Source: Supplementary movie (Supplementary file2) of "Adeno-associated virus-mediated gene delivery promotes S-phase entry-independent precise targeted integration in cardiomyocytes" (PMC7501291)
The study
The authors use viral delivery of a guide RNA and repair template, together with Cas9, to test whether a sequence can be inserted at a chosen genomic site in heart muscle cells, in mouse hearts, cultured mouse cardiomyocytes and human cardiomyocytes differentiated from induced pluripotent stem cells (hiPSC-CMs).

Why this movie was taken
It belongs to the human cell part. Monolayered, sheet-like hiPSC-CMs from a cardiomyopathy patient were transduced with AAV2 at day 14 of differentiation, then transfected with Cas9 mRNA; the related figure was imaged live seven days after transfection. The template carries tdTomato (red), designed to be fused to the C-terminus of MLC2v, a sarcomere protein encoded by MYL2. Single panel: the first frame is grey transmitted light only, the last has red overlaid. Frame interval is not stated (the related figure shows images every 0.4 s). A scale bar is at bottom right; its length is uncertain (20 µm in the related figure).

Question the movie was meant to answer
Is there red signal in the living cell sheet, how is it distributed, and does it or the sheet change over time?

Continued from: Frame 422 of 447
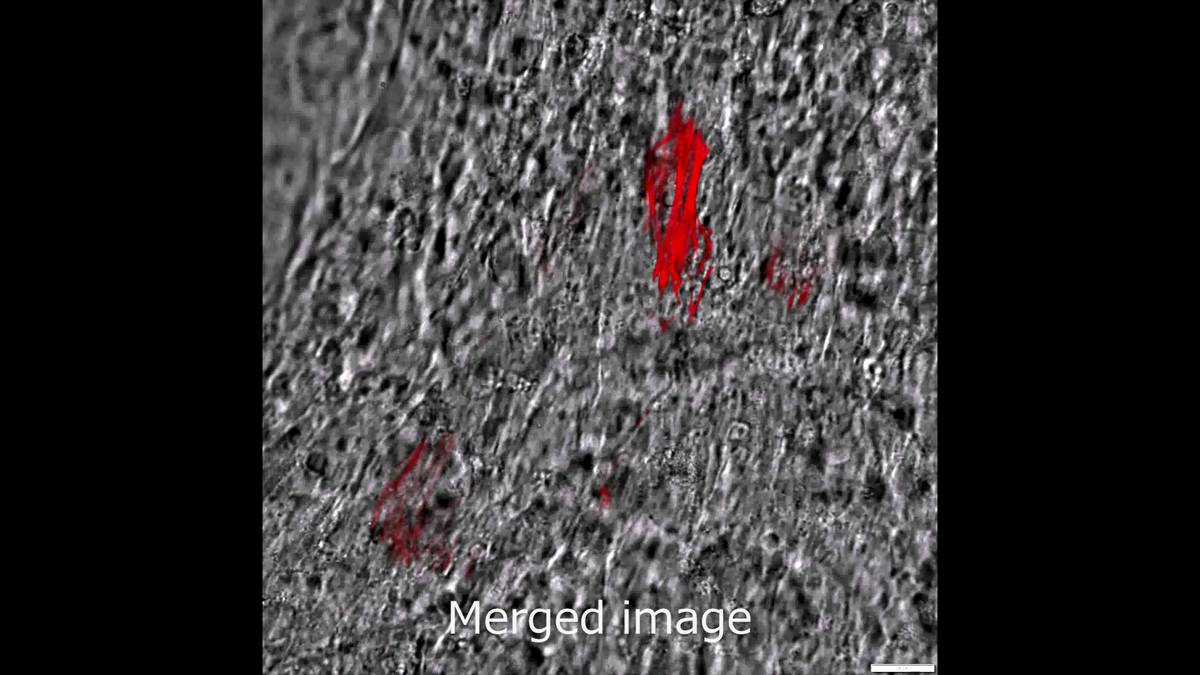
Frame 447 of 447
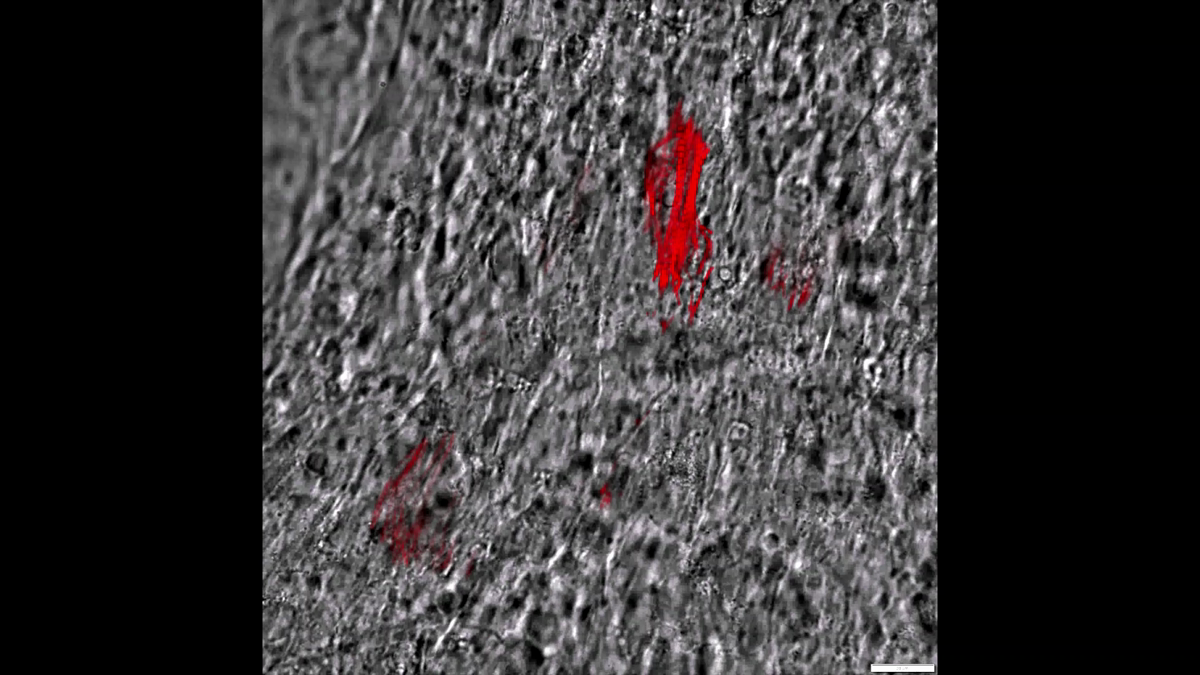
The sheet stays relaxed: the edited cardiomyocyte keeps its length and position, and the faint cell, the small labelled patch between them and the far-side ringed vesicle hold still too. Low tension after the recoil would look like this, and the transmitted-light sequence ended in the same stillness. The images stay live and no second beat starts, so the sheet is resting, but without the next beat the interval cannot be read.

Labelled filaments neither brighten nor fade noticeably, so the distribution stands: one bright cell, a few faint ones, and a sheet mostly without detectable MLC2v–tdTomato. This suits infrequent template-directed repair, although cells with inactive MYL2 would also be dark.

Overall, the movie shows that a cell carrying sarcomere-patterned fusion shortens by about 13% and re-extends within a moving sheet, so the tag does not visibly prevent contraction. It does not show whether that cell generates normal force, whether beating is rhythmic, or whether the insertion is precise in the genome.

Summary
The movie shows a coupled sheet of human cardiomyocytes going through one contraction and relaxation, with rest before and after, displayed three ways. In such cells, calcium lets myosin pull on actin, and junctions and matrix pass the tension on. Times are frame numbers because the true interval is unknown.

In transmitted light (frames 1–149), the sheet rests until frame 40, then the whole field starts to move in the same image. Movement is fast to about 51 and nearly stops by about 57–75. From about 77 cells on the smooth corner's side recoil while the far side is still drawn toward that corner; the far side follows from about 89. By 113 most landmarks are back within about 0.5 µm, if the bar is 20 µm, and the sheet is quiet to 149. In fluorescence (150–298), MLC2v–tdTomato marks one bright cardiomyocyte and a few faint ones. The bright cell shortens from 190, stays about 13–14% short from about 207 to 231, and re-extends by about 257, upper end first. Its roughly 2.1 µm cross-bands blur and then return, from filament sliding, motion or defocus. The overlay (299–447) repeats all of this with the same timing and matching images, so it is the same beat replayed: shortening from 338, a plateau at about 357–380 and re-extension by about 408.

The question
The movie partly answers the question. Signal is clearly present in the living sheet: one bright cell and a few faint patches or cells, with most of the sheet showing no detectable MLC2v–tdTomato (frames 150, 299, 447). Within the bright cell it lies in cross-banded myofibrils (150, 271), as expected for a fusion on thick filaments. The sheet deforms and returns (40–113), and the labelled cell shortens and re-extends (190–257, replayed 338–408). Fainter filaments come and go reversibly, probably through focus, so the movie gives no evidence of changing expression. Only one beat was recorded, so it does not establish rhythm or beat rate. Nor does it establish editing efficiency, normal force or precise genomic insertion.

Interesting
1. The sheet releases tension unevenly: cells near the smooth corner reverse while far-side cells are still being drawn toward that corner (frames 77–87, replayed to 387). The bright cell's two ends also let go one after the other (231–257). The order is fairly certain, the cause is not. In other hiPSC-CM sheets on rigid surfaces, such multiphasic motion occurs despite uniform action potentials, and a model ties it to differences between cells pulling on stiff attachments (PMC9299844). Calcium or voltage imaging with traction-force mapping at a known frame rate would separate the possibilities.

2. The faint cell is carried 3–5 µm along the sheet and its filaments shorten by about 7–9%, less than the bright cell's 13–14%. It may be weaker, more heavily loaded by neighbours, or partly out of the focal plane. I am only moderately sure, because defocus can trim its ends. Volumetric imaging with single-cell calcium recording, before and after blocking myosin, would test this.

3. The bright cell's myofibrils part around an unlabelled space and splay at the lower end (271, 447). The space could hold the nucleus or a vacuole, and the splayed ends could be separate attachments or immature myofibrils. The pattern is clear, its meaning a guess. DNA dye and staining for α-actinin and N-cadherin would help, with unedited cells as controls.

